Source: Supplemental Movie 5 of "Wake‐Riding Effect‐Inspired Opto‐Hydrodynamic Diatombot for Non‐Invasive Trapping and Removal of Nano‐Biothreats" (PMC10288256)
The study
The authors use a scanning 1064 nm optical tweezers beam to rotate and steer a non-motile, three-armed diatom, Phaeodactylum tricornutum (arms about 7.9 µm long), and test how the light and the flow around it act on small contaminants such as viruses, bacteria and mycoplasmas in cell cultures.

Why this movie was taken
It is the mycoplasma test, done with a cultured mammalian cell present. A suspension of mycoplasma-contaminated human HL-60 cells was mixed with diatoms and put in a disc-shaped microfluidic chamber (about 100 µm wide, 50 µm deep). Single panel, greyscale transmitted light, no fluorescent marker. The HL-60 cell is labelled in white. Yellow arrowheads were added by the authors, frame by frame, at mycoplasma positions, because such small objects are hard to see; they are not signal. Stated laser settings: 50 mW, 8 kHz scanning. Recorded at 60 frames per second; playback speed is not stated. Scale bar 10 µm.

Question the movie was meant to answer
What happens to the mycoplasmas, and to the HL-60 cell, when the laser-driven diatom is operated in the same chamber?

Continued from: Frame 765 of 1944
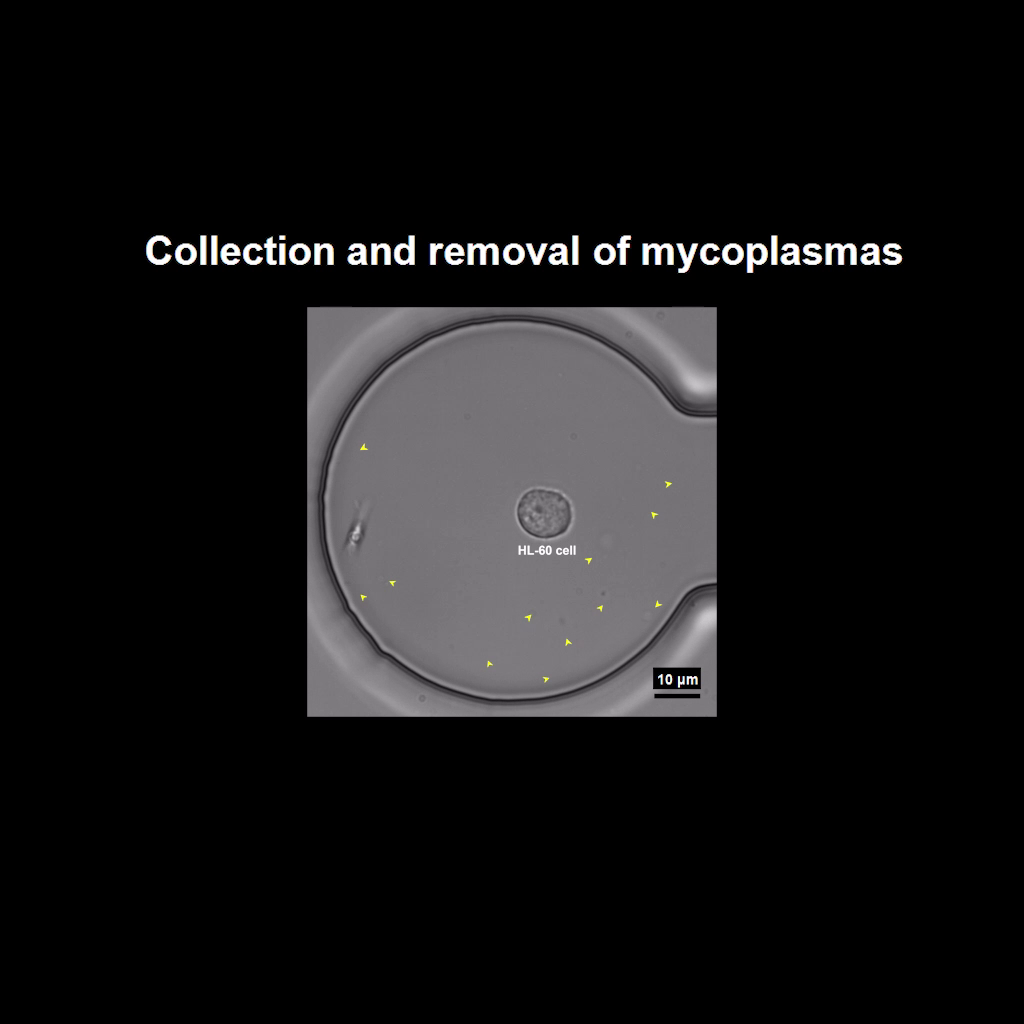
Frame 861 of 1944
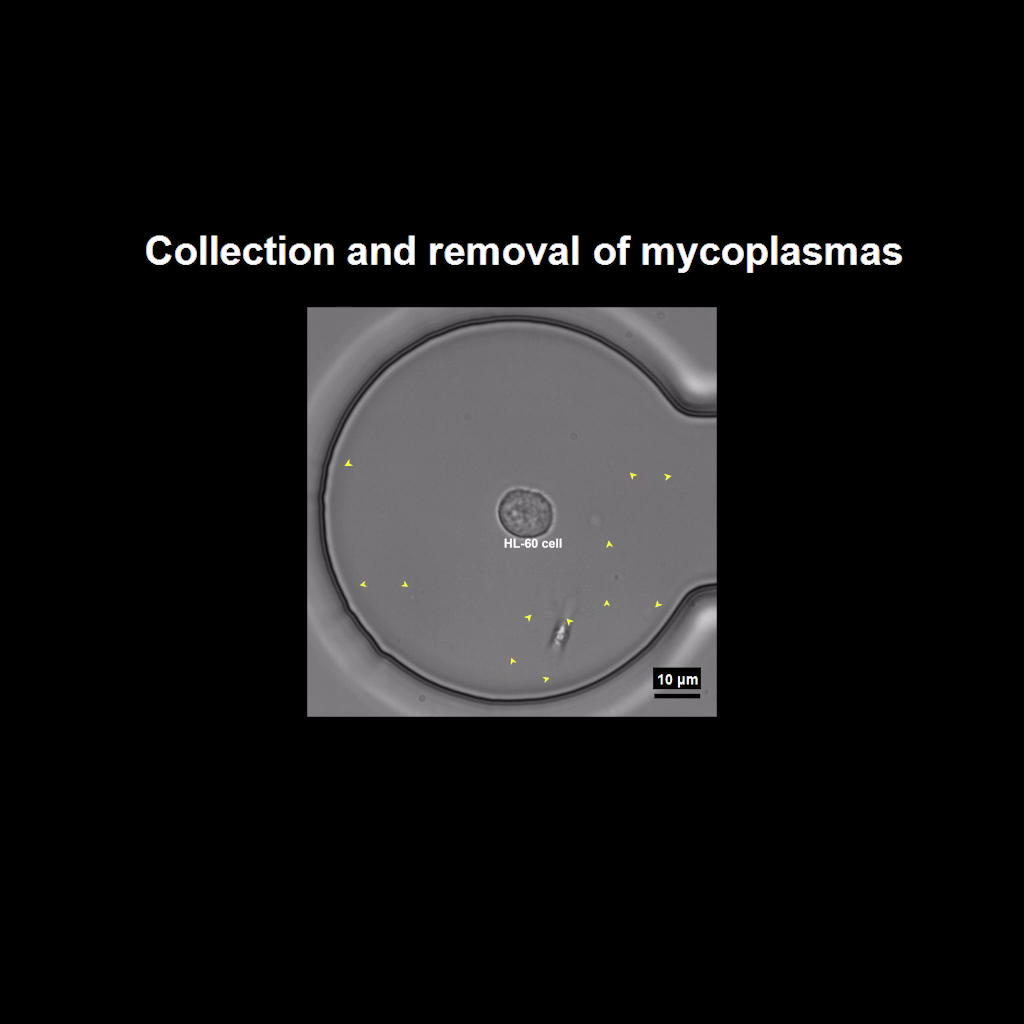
The circling diatom stirs more than it collects: about six circuits, with the centre moving some 40 µm along the HL-60-side wall toward the opening, leave twelve mycoplasmas marked. The bacterium nearest its route traces an almost closed counterclockwise loop: carried forward along the wall-facing edge, lifted round the front and swept back on the HL-60-facing side, ending about 1–3 µm from its start. A circuit that is itself travelling would leave such a path in the fluid it drags, and it shows again that nearness need not mean capture.

Others follow the same sense, one by about 10 µm on the opening side of the HL-60 cell. Yet one mark stays fixed while the circuit moves over it, so that bacterium is probably stuck, at another depth or not re-marked. A different bacterium now lies beside the diatom, its capture unresolved.

The HL-60 cell drifts about 5 µm away from the opening once the circuit lies between it and the wall, the direction the dragged fluid should move there. Its granule pattern changes, perhaps through rolling, but its outline stays intact.

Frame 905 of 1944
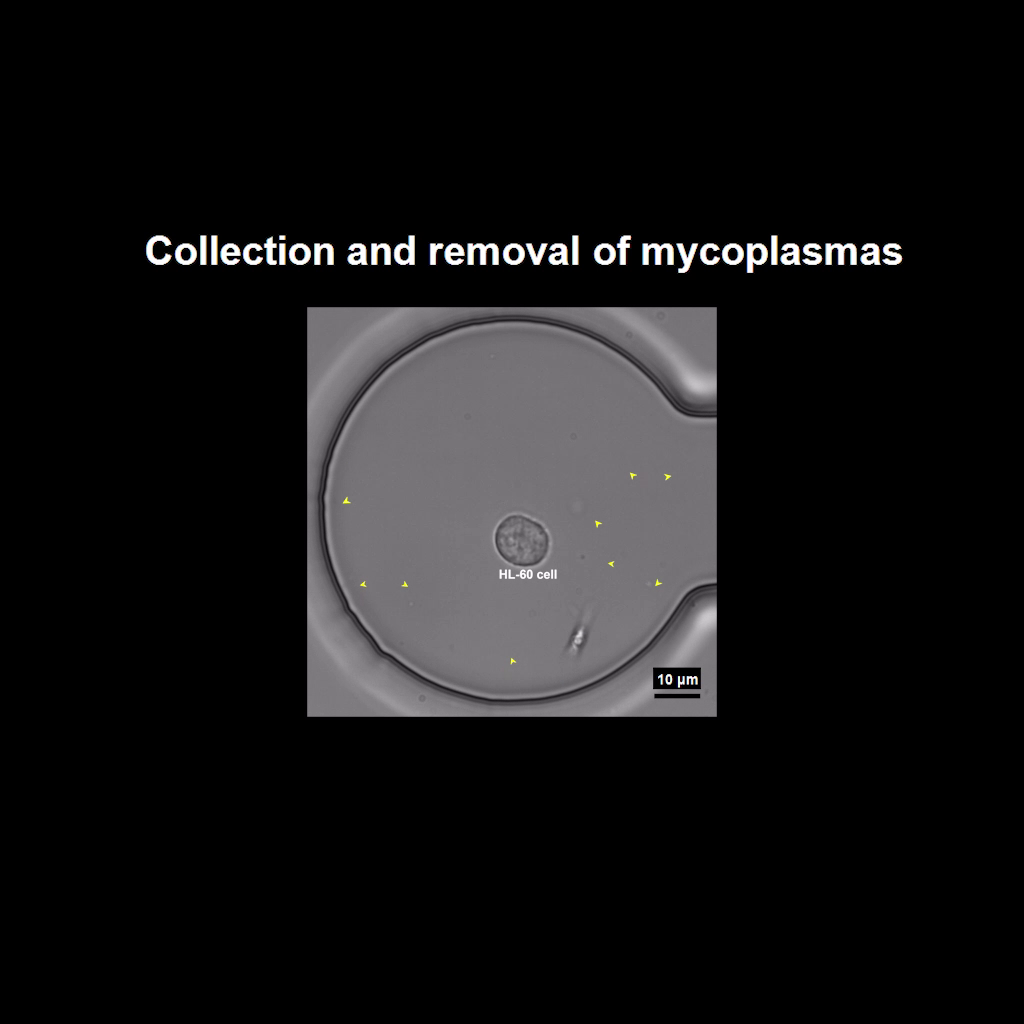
The circling diatom resumes collecting as the laser moves its circuit between the HL-60 cell and the nearby wall, and the marked mycoplasmas fall from twelve to nine in under three circuits. The first to go is the long-fixed bacterium, which now lies inside the circuit, so it was probably not firmly stuck. The second, close to the wall, vanishes nearly together with it. The diatom had come within about 9 µm, so a brief pass could have taken it, though loss of focus or a dropped mark remain possible. The third is the one left beside the diatom. Its mark shifts about 7 µm within the circuit and disappears after the diatom passes within about 3 µm.

Surviving bacteria on the opening side, and one at the far wall, move about 5–9 µm counterclockwise, as fluid dragged by the circuit predicts. Five marks stay fixed.

The HL-60 cell drifts about 6 µm toward the wall side where the diatom is working, its largest displacement so far and again in the sense of the flow. It remains rounded, with no blebbing or rupture visible.

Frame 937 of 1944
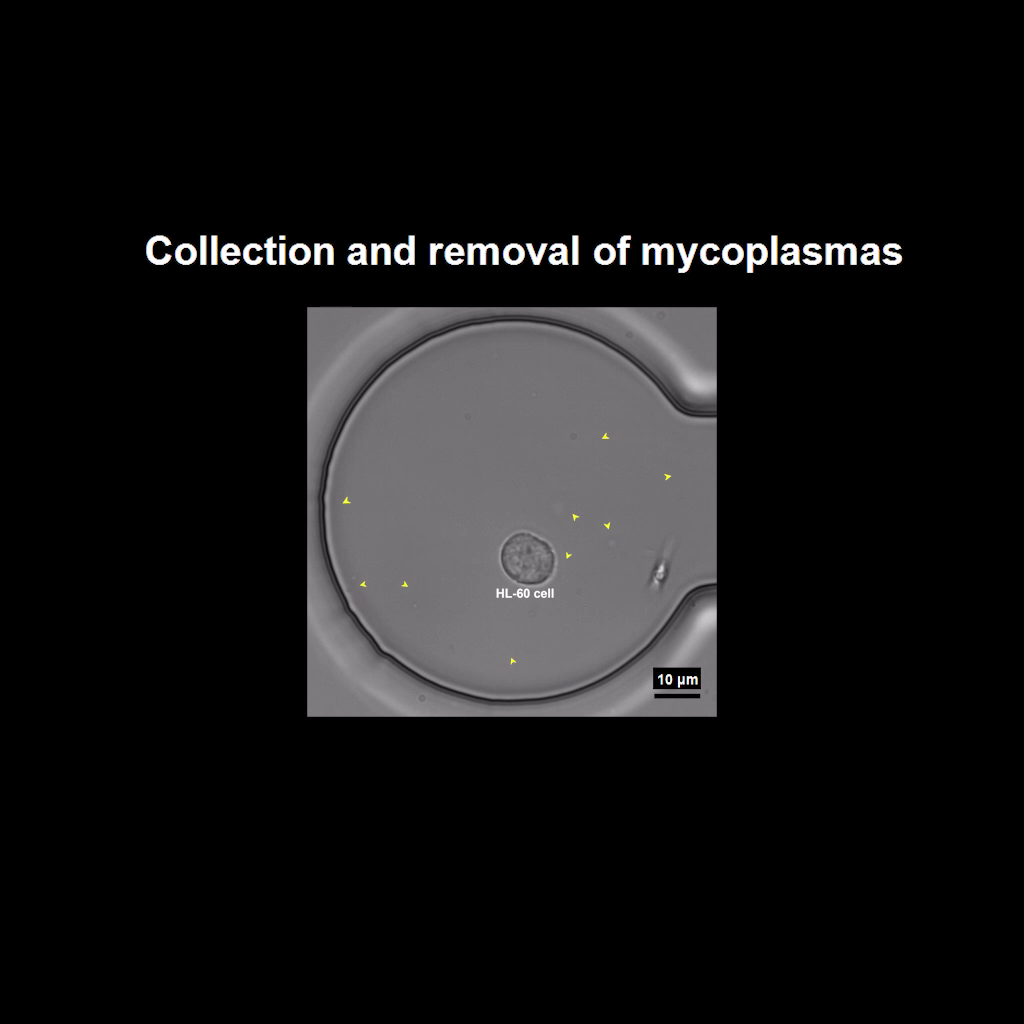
The circling diatom collects nothing over this interval: nine mycoplasmas stay marked through about a circuit and a half, while the circuit's centre moves roughly 17 µm toward the opening. The bacterium nearest the opening is carried up the opening side of the circuit, over the side across from the HL-60-side wall and then back toward the HL-60 cell, a counterclockwise arc of more than 20 µm. It keeps ahead of or behind the passing diatom and is not held. Probably the dragged fluid carries a bacterium round unless something brings it close enough to the diatom itself.

Three others shift about 5–10 µm in the same sense, and one ends only about 3 µm from the HL-60 cell's margin, so stirring can also bring contaminants toward the host cell. Five marks stay fixed, and one of the longer shifts happened with the diatom some 30 µm away, so stepwise marking still blurs the timing.

The HL-60 cell drifts about 4 µm toward the nearby wall, as the flow predicts. It stays rounded with an unbroken outline, even when the diatom passes within a few micrometres.

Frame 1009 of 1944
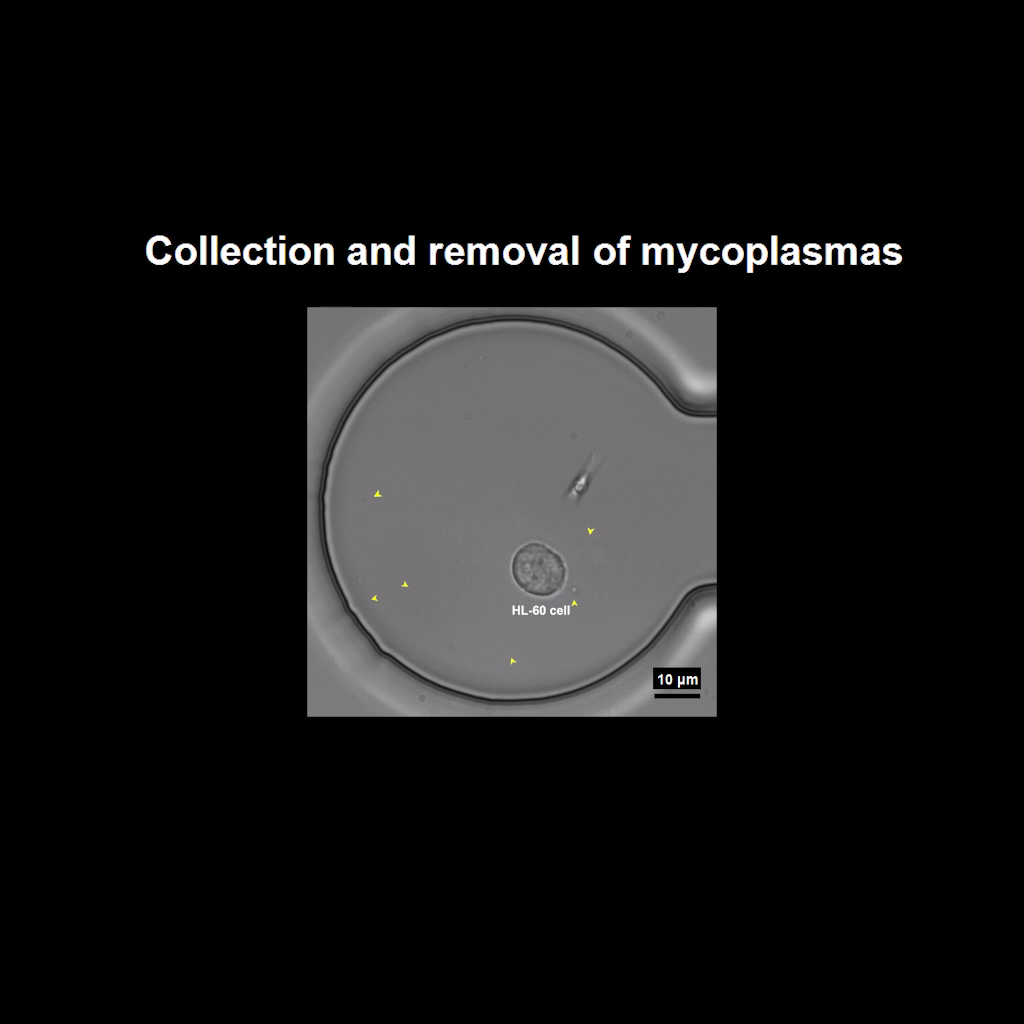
The circling diatom collects efficiently here, cutting the marked mycoplasmas from nine to six and clearing the group nearest the opening in four to five circuits. The first loss is the bacterium that had just been carried round toward the HL-60 cell: its mark shifts about 10 µm to the circuit's wall-side edge, lies close to the diatom's body and is then gone. The second, nearest the opening and almost still for a long time, disappears after the diatom comes within about 4 µm of it, so it was probably not firmly stuck. The third lies across from the HL-60 cell and goes as the circuit moves onto it, again with the diatom about 4 µm away. All three losses lie along the diatom's track, which favours capture by the passing diatom over random loss of marks.

Proximity still does not guarantee capture. One mark comes close to an arm yet stays behind, later shifting about 5 µm. Another bacterium slides about 10 µm around the HL-60 cell's margin, its final arrowhead pointing to a faint speck, so flow can move bacteria past the host cell as well as toward it. Near the far wall, one late shift fits the flow but a 7 µm inward one does not.

The HL-60 cell drifts about 3–4 µm in the sense of the flow, with its outline intact.

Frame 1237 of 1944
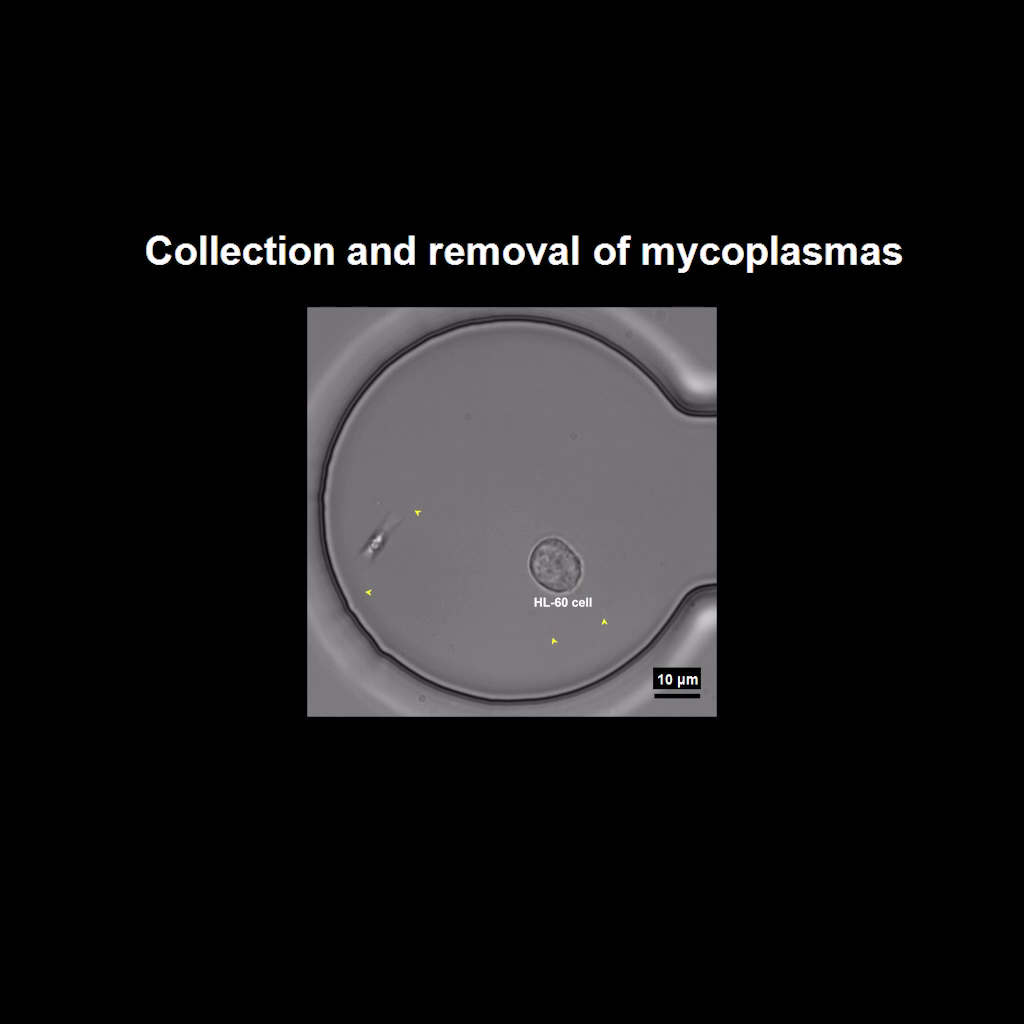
The laser takes the diatom's circuit from the opening along the side across from the HL-60 cell to the far wall, about thirteen circuits, and the marked mycoplasmas fall from six to four. The bacterium between the circuit and the HL-60 cell is first carried about 15 µm toward the opening along the HL-60-facing edge, then lost. The diatom is no nearer than about 9 µm in the frames, so capture is less certain than usual. The second loss comes at the far wall, where a bacterium first moves about 7 µm counterclockwise as the circuit approaches.

The flow again competes with collection. A bacterium that had held still with the diatom away is probably swept about 17 µm toward the HL-60 cell, then back round the circuit's far side. It was therefore not firmly stuck, though two marks change at once here and which of them was lost is uncertain. Of two bacteria beyond the HL-60 cell, one ends with a 7 µm shift away from the opening, against the flow.

The HL-60 cell drifts about 4 µm, mainly toward the opening, with its outline intact. Its flatter side has also turned slowly clockwise, opposite to the circulation, so the cell is probably rotated by the shear across it as well as carried.

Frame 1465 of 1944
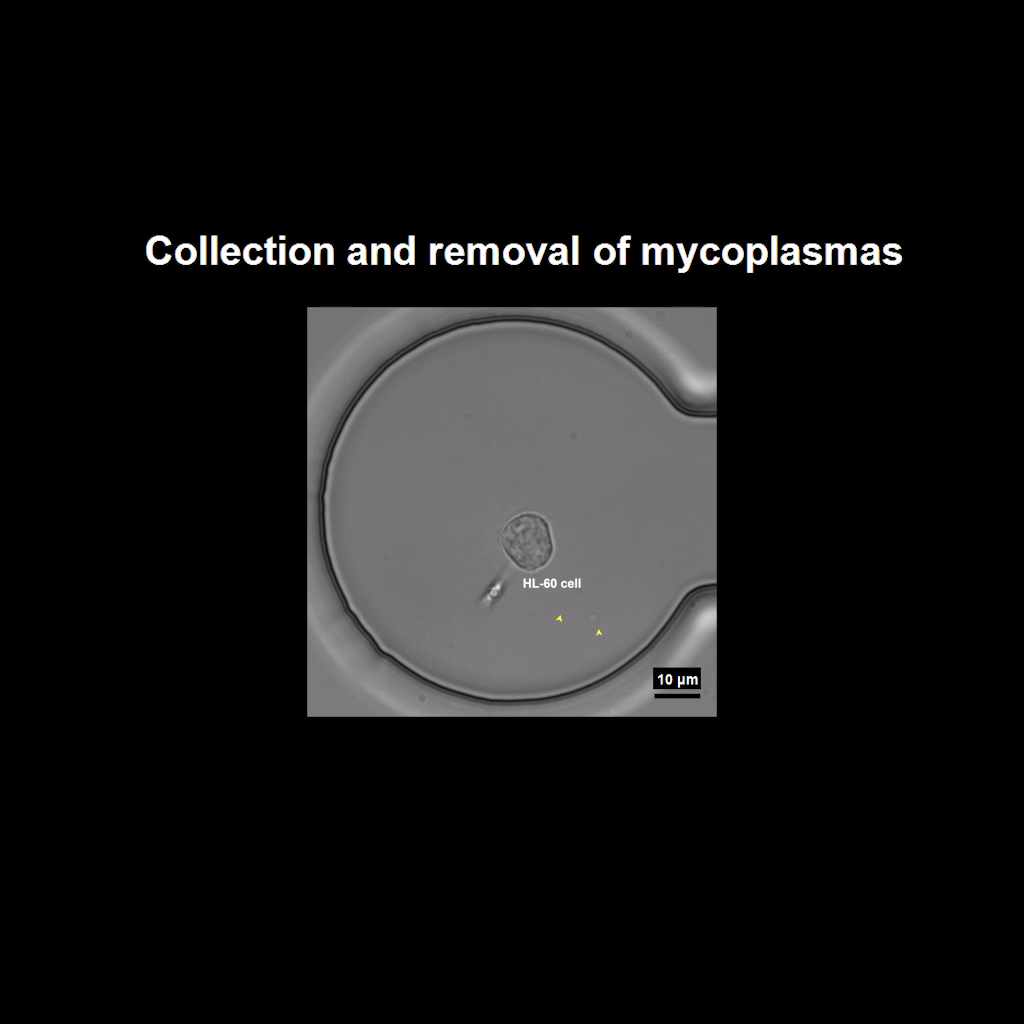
The circling diatom clears the far-wall side of the chamber, and the marked mycoplasmas fall from four to two over about fourteen circuits. The bacterium near its edge makes about one full counterclockwise lap, its distance from the circuit's centre shrinking at first. Its mark is missing briefly as the diatom passes over it, reappears about 7 µm on, and finally vanishes with the diatom about 4 µm away. The flow that elsewhere carried bacteria past probably delivered this one to be held, perhaps after a first brief hold failed. The bacterium at the wall slides about 15 µm along it, mostly counterclockwise, drifts back slightly and is lost soon after the diatom passes within about 5 µm.

Both remaining bacteria lie beyond the HL-60 cell. One shifts about 5 µm with the flow, the other about 2 µm against it, perhaps by diffusion or re-marking.

The HL-60 cell makes its largest displacement yet, about 7 µm toward the chamber centre, fastest as the circuit moves in beside it and in the sense of the flow. An arm reaches its margin in projection; contact is unresolved. Its outline becomes slightly more angular and keeps turning slowly clockwise, but no blebbing or rupture is visible.

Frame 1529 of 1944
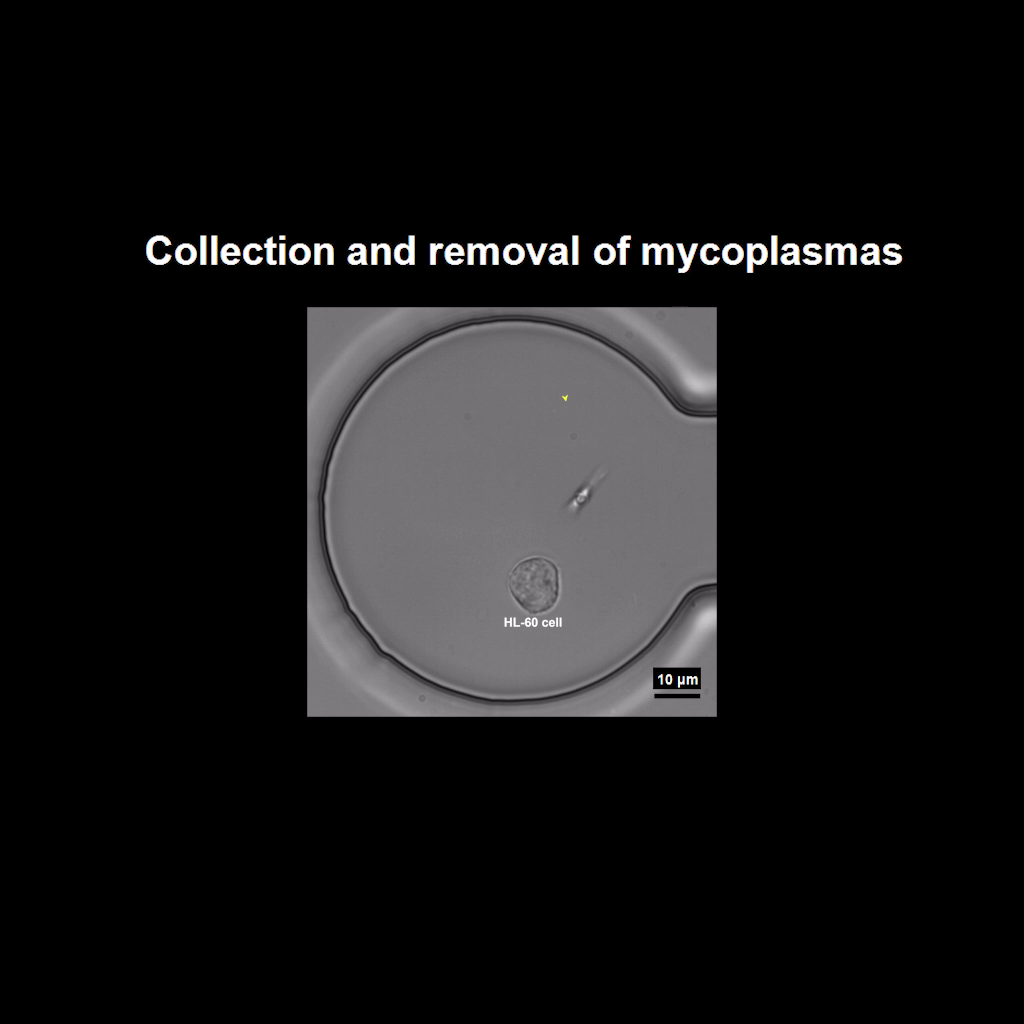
The circling diatom probably takes both remaining marked mycoplasmas, yet the chamber is not clear: one mark appears in a new place. The laser moves the circuit past the wall side of the HL-60 cell and on toward the opening in under five circuits. The first bacterium's mark goes as the circuit's edge reaches it, with the diatom about 4 µm away. The second is carried counterclockwise about 25 µm round the opening side of the circuit, then over toward the HL-60-facing far edge. It is last marked about 3 µm from the diatom.

In the next sampled frame a bacterium is marked some 27 µm from that spot, on the side across from the HL-60 cell. Flow is unlikely to have carried the same one that far at once; it is probably shed or previously unmarked.

The HL-60 cell makes its largest displacement, about 10 µm overall toward the wall side just cleared. It shifts first sideways, then wallward as the circuit rounds it, as fluid dragged by the circling diatom predicts. Even with the diatom nearly at its margin, its outline stays intact.

